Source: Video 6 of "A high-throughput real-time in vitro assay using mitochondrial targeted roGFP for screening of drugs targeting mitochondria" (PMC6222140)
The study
The authors make human cancer cell lines stably expressing a redox-sensitive GFP in mitochondria (mt-roGFP), and use live imaging to test how drugs and natural compounds affect mitochondria.

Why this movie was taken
It is one of a set following single compounds, here resveratrol (dose not given in the caption; 200 µM elsewhere in the paper). Human U2OS osteosarcoma cells express mt-roGFP, excited at 405 and 488 nm; a higher 405/488 ratio means more oxidised. They were stained with TMRM, a red dye retained by mitochondria with membrane potential; 10 nM was kept in the medium. Confocal imaging. Panels are unlabelled: top left green, presumably mt-roGFP; top right transmitted light (DIC); bottom left apparently the colour-coded ratio (no colour key); bottom right black in the first and last frames, possibly the TMRM channel. Printed clock runs from 0 to 1 day 5 h 30 min; scale bar not legible.

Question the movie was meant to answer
Do mitochondrial redox ratio, TMRM signal and cell appearance change during treatment, and if so, when and in which cells?

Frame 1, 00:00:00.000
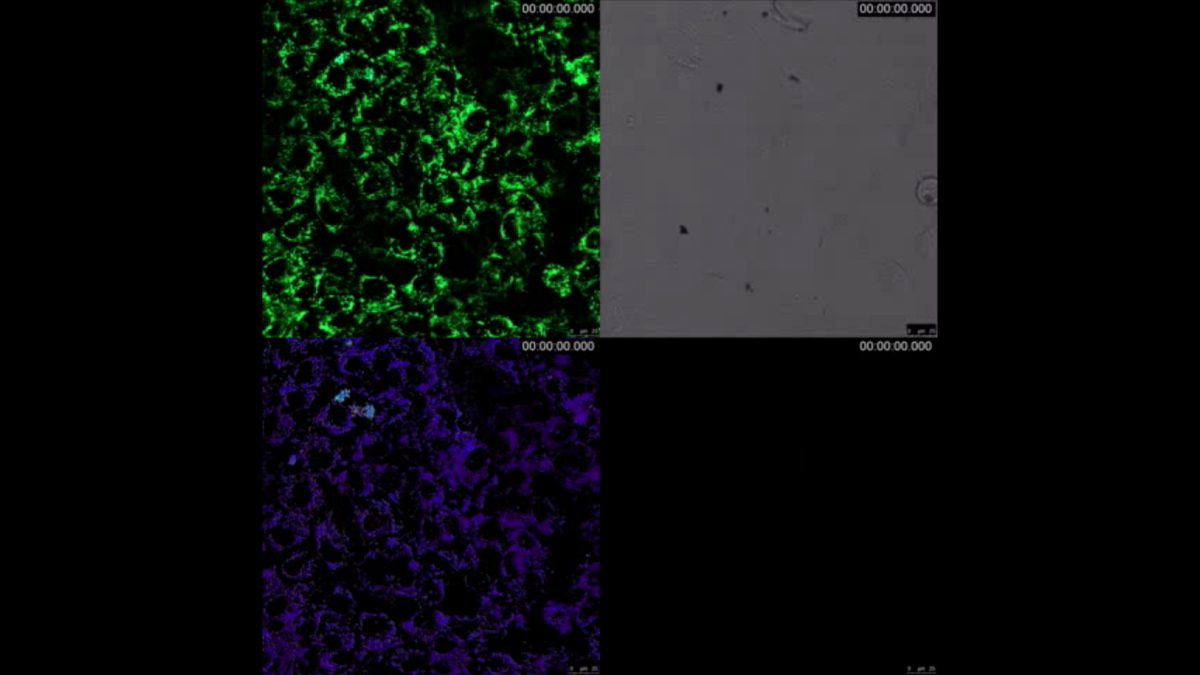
These U2OS cells carry roGFP in the mitochondrial matrix, where paired cysteines on the protein form a disulfide when conditions turn oxidising. Emission after 488 nm excitation then falls and emission after 405 nm excitation rises. In airway cells, roGFP2 follows the glutathione couple through glutaredoxin (PMC3621206), so the ratio reflects the balance between respiratory-chain oxidants and NADPH-driven reduction. TMRM would report the membrane potential set by proton pumping. Resveratrol is known both as an antioxidant and, at high doses, as a mitochondrial toxicant, so the experiment asks which effect these mitochondria show, and when.

At the start the cells form a nearly confluent layer, with mitochondria as granules and short threads packed around dark, probe-free nuclei. The sensor is therefore confined to the organelles, and brightness differences between cells probably reflect expression or focal height. The ratio is fairly uniform at what is probably the reduced end: there is no key, but dying camptothecin-treated cells in the same study move to the other end of the scale. A few small clusters beside one nucleus stand out with relatively more 405 nm signal: locally oxidised mitochondria, or autofluorescent lysosomal material or debris. Most cells lie flat, giving little transmitted-light contrast. One rounded object at the edge holds no clear mitochondrial sensor signal, so it is more likely a dead or detached cell, or one above the focal plane, than a labelled cell in division. The TMRM panel is already black, whereas the same panel shows bright mitochondria at 0 h in the camptothecin and staurosporine movies. These mitochondria may therefore already lack potential, but missing dye or display scaling could give the same result.

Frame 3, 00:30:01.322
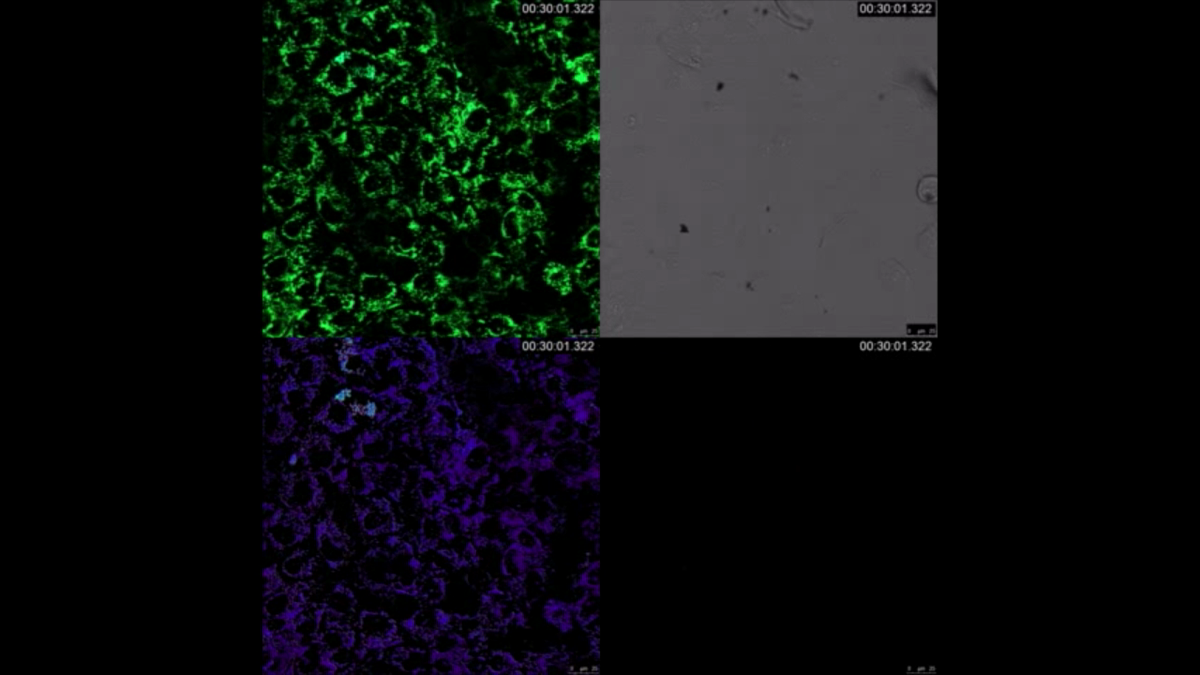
Most of these mitochondria hold their redox state through the first half hour. The roGFP ratio stays uniformly low across the layer, so glutathione and NADPH-driven reduction are probably keeping up with oxidant production. If resveratrol is already present, it has caused no general oxidation; a sensor already near its reduced limit could hardly show an antioxidant effect.

The exception is one cell at the edge of the field, near the clusters noted earlier. A single high-ratio spot there has become a string of granules along the side of its nucleus, while its neighbours have not changed. The high-ratio granules lie on that cell's own sensor-labelled mitochondria, which favours oxidation in one vulnerable cell over unrelated debris, although autofluorescence exposed by weak sensor signal remains possible.

The mitochondria are already strikingly still. Apart from a small shared shift of the whole field, they stay within a few tenths of a micrometre of where they were, without swelling or fragmentation. Mitochondria in the study's other treated movies rearrange visibly over half an hour, so transport here has probably stopped before, or very soon after, imaging began. The rounded object is unchanged, and no TMRM signal appears.

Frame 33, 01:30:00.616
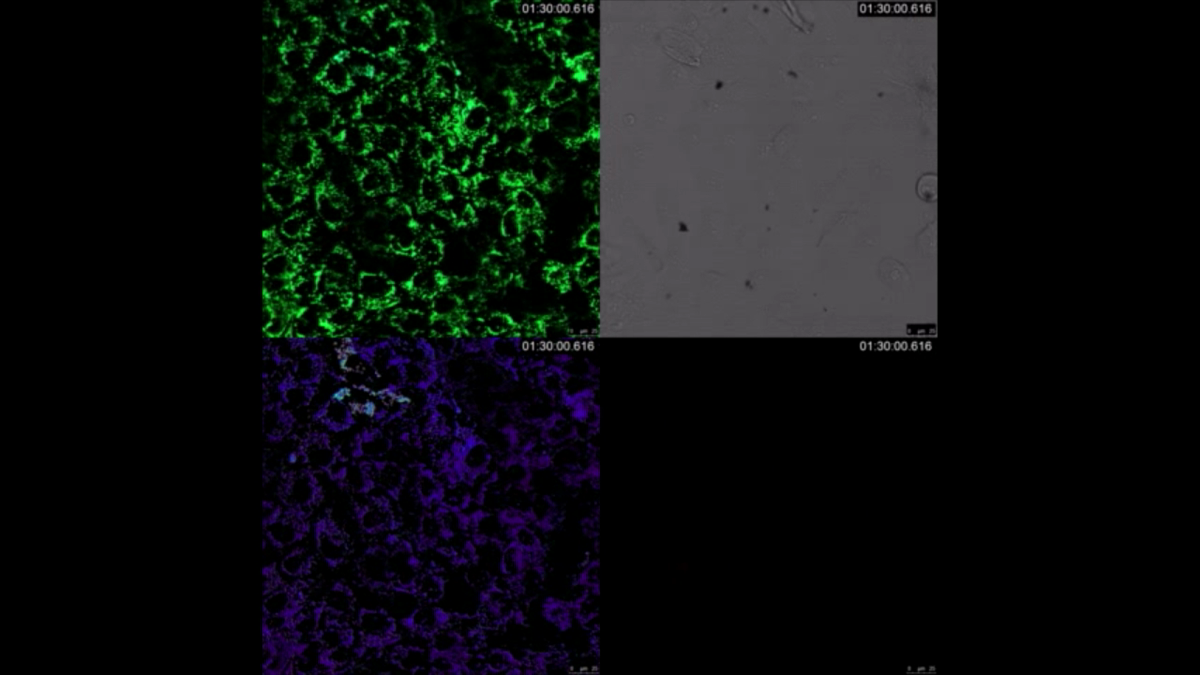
A further cell in the first patch has probably lost control of its mitochondrial redox state, while most of the layer holds a low roGFP ratio. By 1 h the cell at the edge of the field had climbed a little further. Between 1 h and 1 h 30 min, a perinuclear arc of mitochondria next to the older clusters switched from low to high in a single step, and adjoining cells stayed low. Matrix reducing capacity is therefore probably still holding in nearly all cells.

The high-ratio granules match mitochondria that this cell already showed, and their 488 nm signal falls by about a sixth while the 405 nm signal holds. That argues against unrelated autofluorescent lysosomes. A steady 405 nm signal is weaker than the rise expected from full disulfide formation, so some sensor loss may contribute. In transmitted light an outline enclosed by this patch has become sharper since 30 min, perhaps because a cell there is contracting or lifting, although other outlines have sharpened too, so focus may contribute.

Elsewhere the mitochondria keep their perinuclear granules and threads, still without moving, and the rounded object persists.

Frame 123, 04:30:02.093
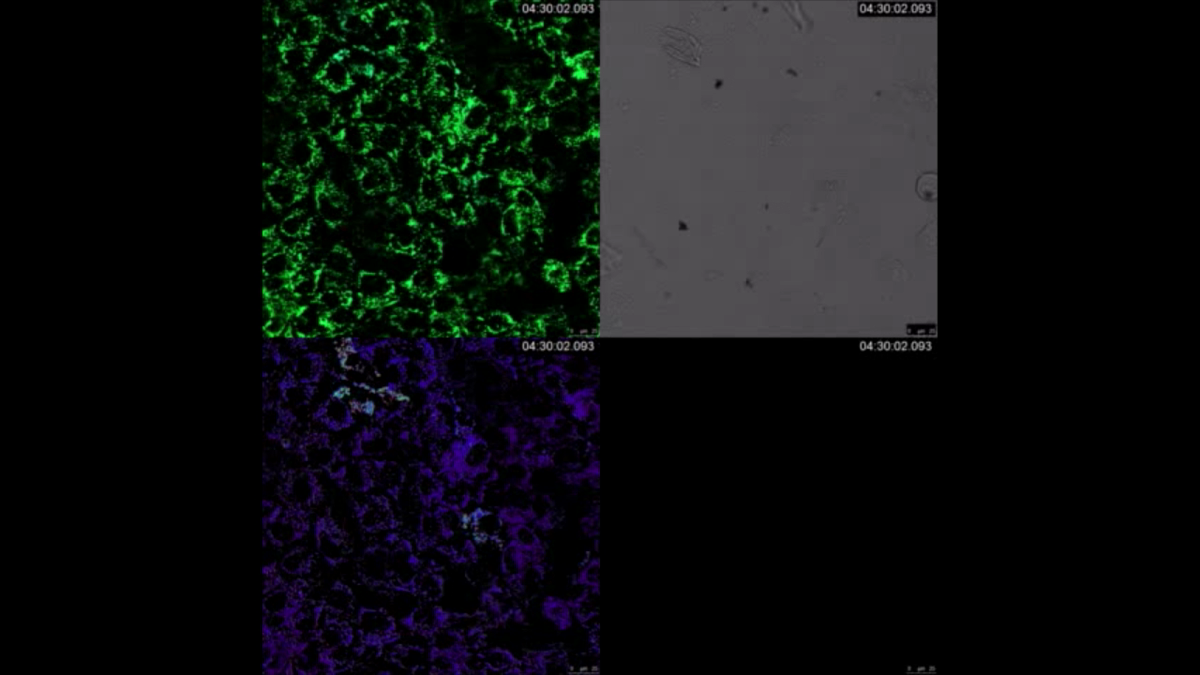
A cell well away from the first patch, the second affected site, now shows what looks like mitochondrial oxidation. Its perinuclear granules, low-ratio at 1 h 30 min, have a raised roGFP ratio by 2 h, rise again by 2 h 30 min and drift higher by 4 h 30 min. Its 488 nm signal falls by about a fifth while its 405 nm signal rises by about a tenth. Opposite changes are what disulfide formation in roGFP should give, so this is the best evidence so far that the sensor is responding. The switch involves many granules beside one nucleus while adjoining cells stay low, suggesting that a single cell crossed its own threshold, probably by losing NADPH or glutathione supply. The same cell becomes granular and more visible in transmitted light by 2 h, as if shrinking or blebbing, which favours cell stress or early death over loose debris.

The first patch has stopped spreading and stays high, so there is no sign of recovery or of a wave through the layer. The object enclosed by it has gained sharper internal outlines. Most mitochondria remain low-ratio granules and threads, so any resveratrol effect on redox is still sporadic. They barely move, the rounded object persists, and TMRM remains absent.

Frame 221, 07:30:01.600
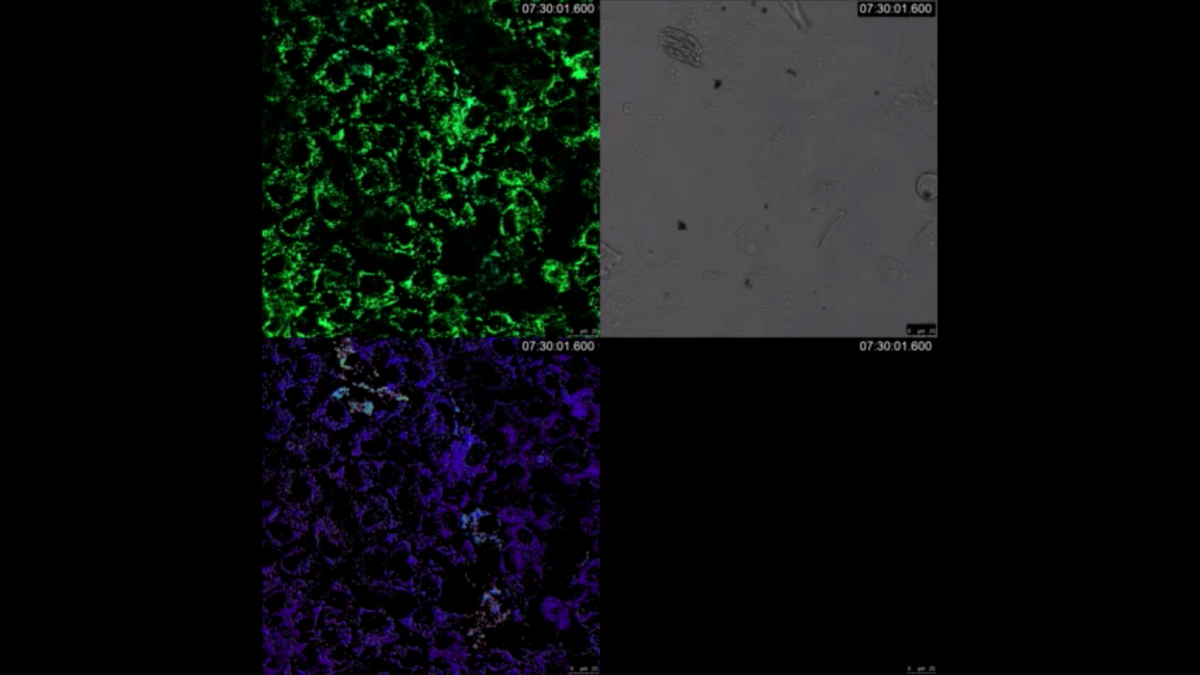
Another isolated cell, the third affected site, has now crossed into what looks like mitochondrial oxidation. Its dim, low-ratio mitochondria become a scatter of high-ratio granules by 5 h, then stay high through 7 h 30 min. Again the change takes at most half an hour and spares adjoining cells, favouring individual thresholds over uniform drift.

Its 488 nm signal falls by about a fifth at the switch and its 405 nm signal rises slightly, the opposite changes expected when disulfide formation alters the sensor. The evidence is weaker than for the second site because this cell was faint to begin with, so sensor loss exposing autofluorescence could add to the ratio.

The affected mitochondria already present stay high without recovering. The object enclosed by the first patch gains steadily darker internal lines. This could be a cell shrinking or vacuolating, or compound crystallising there, since resveratrol is poorly soluble in water (PMC3506282). An elongated outline also gains contrast next to the third site. Most mitochondria elsewhere keep their low ratio and granular, perinuclear arrangement, and they barely move. TMRM remains absent.

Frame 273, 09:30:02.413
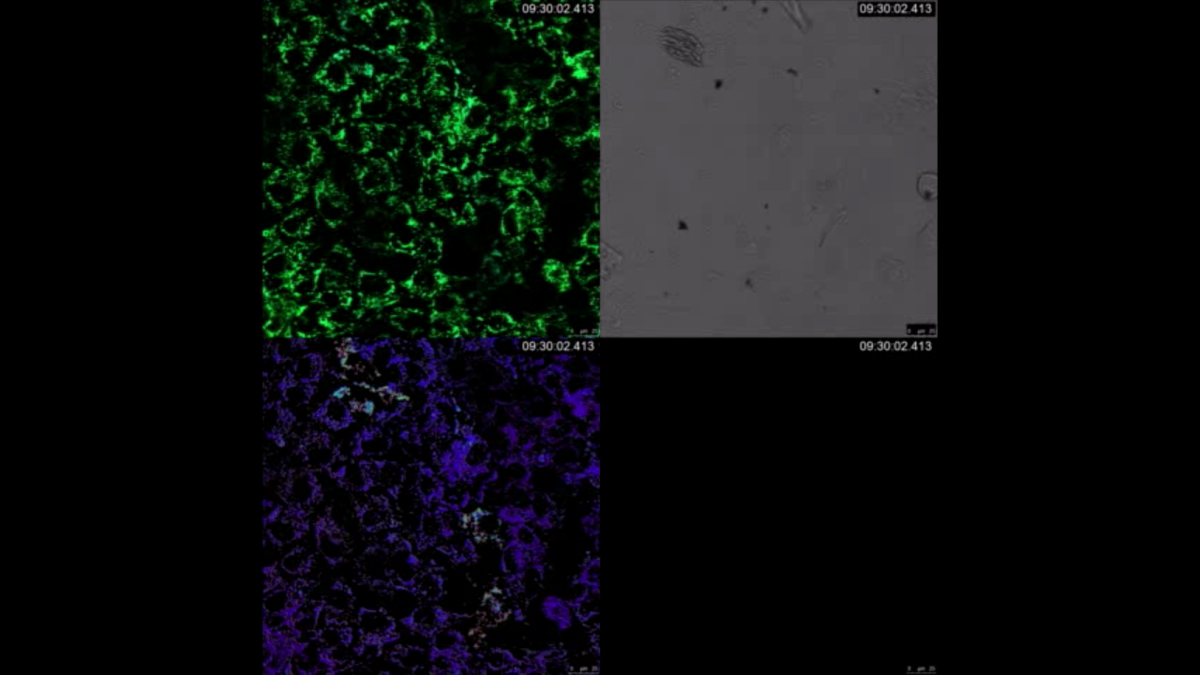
No further cell clearly crosses into the high-ratio state over these two hours. The second affected cell moves up the roGFP scale at 9 h to 9 h 30 min, but unaffected, weakly labelled cells in the half of the layer around the first patch move up at the same moment. The step is therefore at least partly shared, from focus, excitation or compression, and says little about that cell's remaining reducing power. The third cell and the first patch stay high, with no recovery in any of them.

Most other mitochondria keep a low ratio and their perinuclear granules and threads. Their mt-roGFP signal declines by a few per cent across the whole layer, with no part singled out, which points to bleaching or slow sensor loss rather than a local change in redox state.

The striated object in the first patch keeps darkening, whether a degenerating cell or compound crystals. The rounded object persists, the mitochondria barely move, and TMRM remains absent.

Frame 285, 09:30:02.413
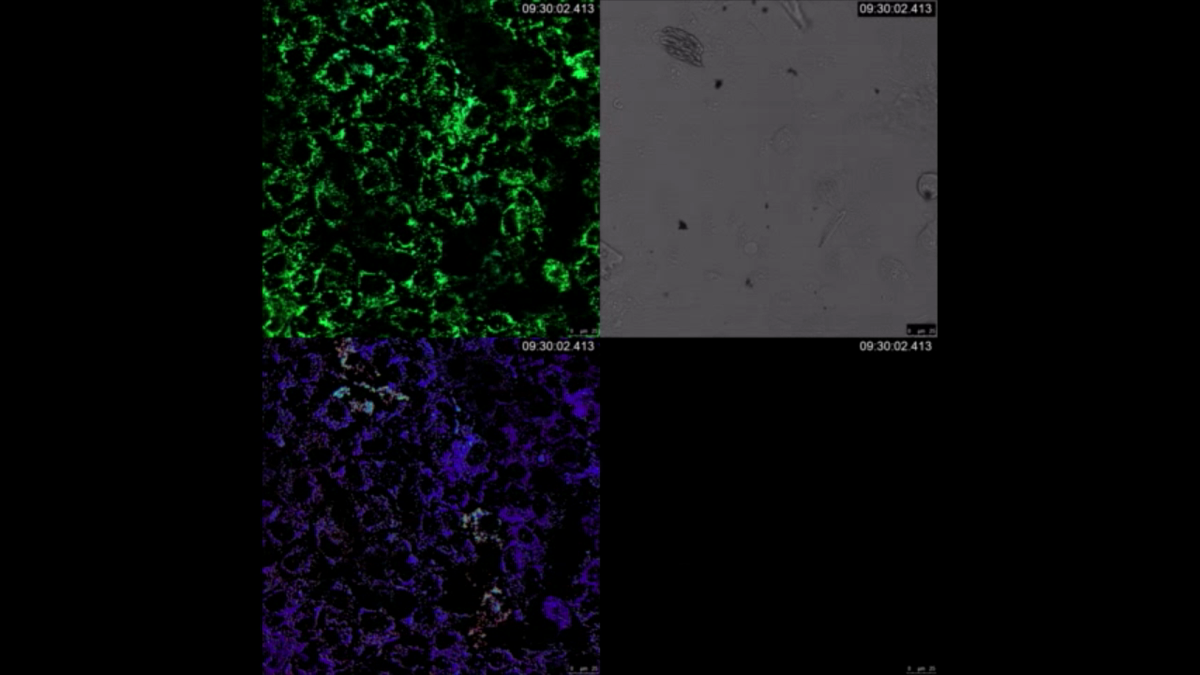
The cells have had no time to change: the clock still reads 9 h 30 min, so this is the same time point held on screen. The affected patches keep their high roGFP ratio, and the neighbouring mitochondria keep their low ratio and perinuclear arrangement. This says nothing about whether oxidation has stabilised, and the TMRM panel is still black.

The hold does show how much video compression can do. Faint outlines of flat cells become clearer in transmitted light with no time passing, so slight sharpening between two single frames is poor evidence of contraction. The elongated outline beside the third affected cell is safer, because it has gained contrast over several successive time points. The strongly contrasted internal lines of the object in the first patch are the same throughout the hold and have built up steadily over hours, so that object has truly changed.

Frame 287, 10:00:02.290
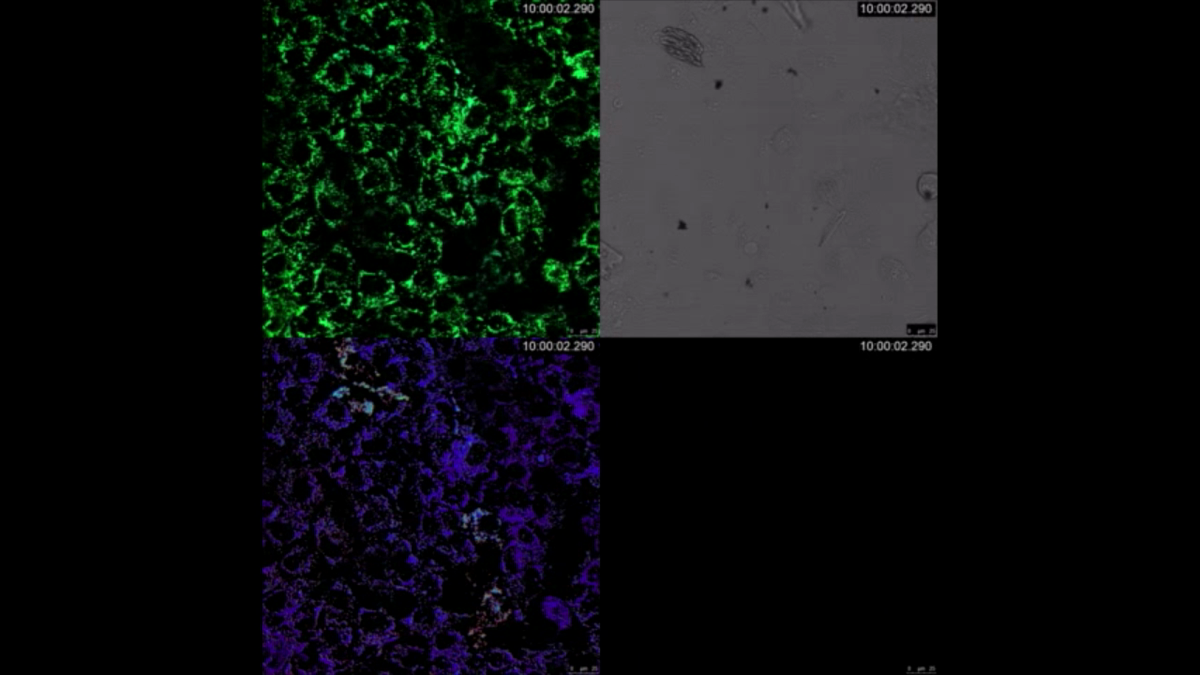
The layer is static over this half hour. No new cell crosses into the high-ratio state, and the first and third patches hold their raised roGFP ratio. The second affected cell steps back down the scale, and so do unaffected cells in the weakly labelled half of the layer. A shared step is more likely imaging or compression than glutathione being reduced again in that cell, and the upward step half an hour earlier deserves the same caution.

Outside the patches, mitochondria keep a low ratio and sit in the same places, granule for granule. Their displacement is about a tenth of a micrometre, and it has been this small since imaging began. In the EGCG and staurosporine movies of this study, the same half-hour interval visibly rearranges mitochondria. Transport along microtubules has therefore probably stopped here, from lost ATP, general toxicity or death of the layer before or early in the recording.

The striated object in the first patch is unchanged. The rounded object has lasted ten hours without any mitochondrial sensor signal, so a dead or detached cell is likelier than mitotic arrest. TMRM remains absent.

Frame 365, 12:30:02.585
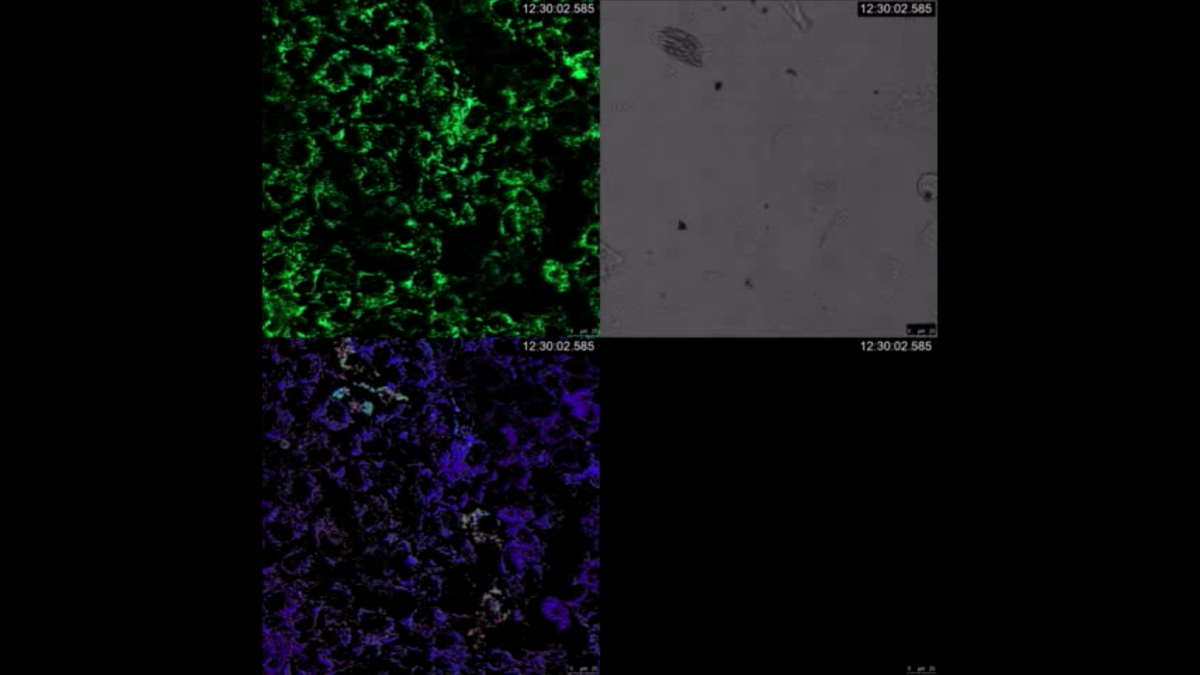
Weakly labelled mitochondria across the half of the layer around the first patch begin to shift toward a mixed roGFP ratio, mostly between 11 h 30 min and 12 h 30 min. About a quarter of the labelled area in that half passes mid-scale by 12 h, roughly double the share at 10 h 30 min, while the brighter half opposite stays low. The second affected cell rises at the same time, so its rise is not clearly its own. Mild oxidation is possible, but the shift goes with dimming mt-roGFP and favours weakly labelled cells, so bleaching, sensor loss or focus could produce it. No single cell switches abruptly.

The second affected cell has lost about two fifths of its starting 488 nm signal and the third more than half. Matrix reducing power may be failing there, but a ratio from less sensor is increasingly vulnerable to autofluorescence.

The first patch is unchanged. Mitochondria still barely move, consistent with stopped transport. The striated object in the first patch continues to darken without a break. The rounded object persists, and TMRM remains absent.

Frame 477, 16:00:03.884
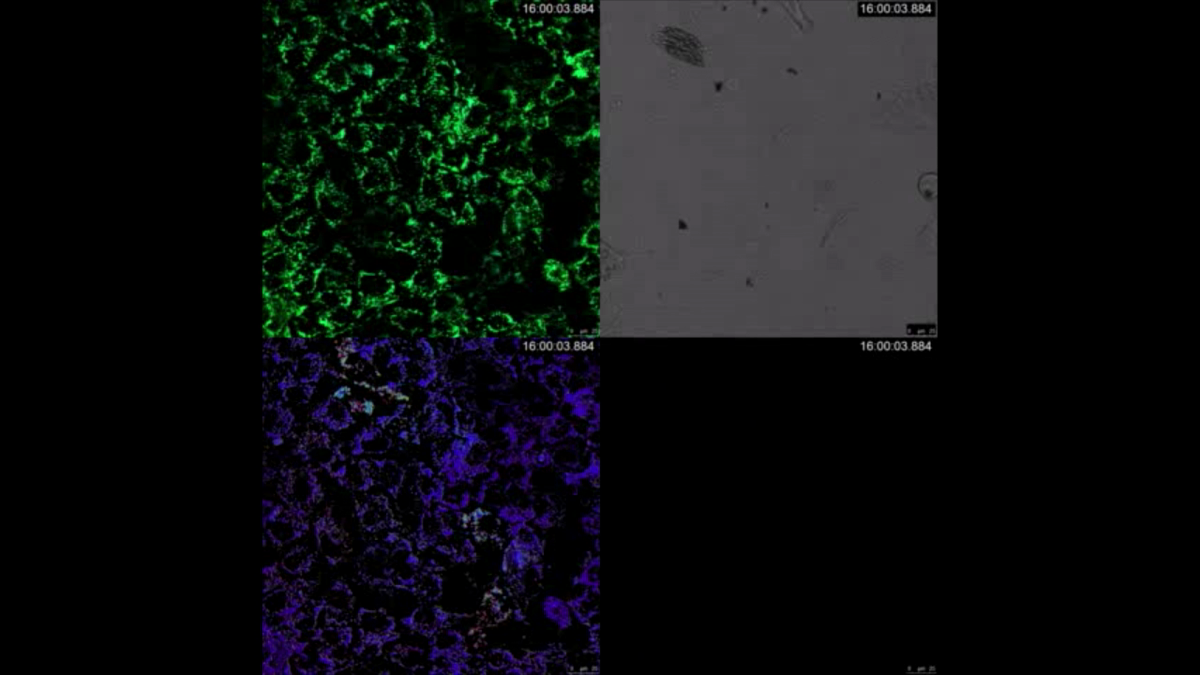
A further cell now appears to be losing control of its mitochondrial redox state, about ten hours after the last abrupt switch. This fourth affected site, beside the second, keeps a low roGFP ratio through most of the interval, begins to rise by 15 h 30 min and is clearly higher at 16 h, so it is changing more slowly than the early cells. Its mt-roGFP looks hazier and less granular, which could mean swelling or leaking mitochondria, or a focus shift.

Nearness to the second and third cells could suggest a local influence, but the long delay and unaffected neighbours still favour separate thresholds, perhaps reached as NADPH or glutathione runs low. The diffuse shift of the weakly labelled half, strongest near 12 h 30 min, has eased somewhat, so part of it came from imaging rather than a lasting redox change.

The three older patches stay high without recovery, while most other mitochondria keep low ratios and barely move. The striated object in the first patch darkens further and keeps its size and pointed outline, which fits dense or crystalline material at least as well as a degenerating cell. The rounded object persists, and TMRM remains absent.

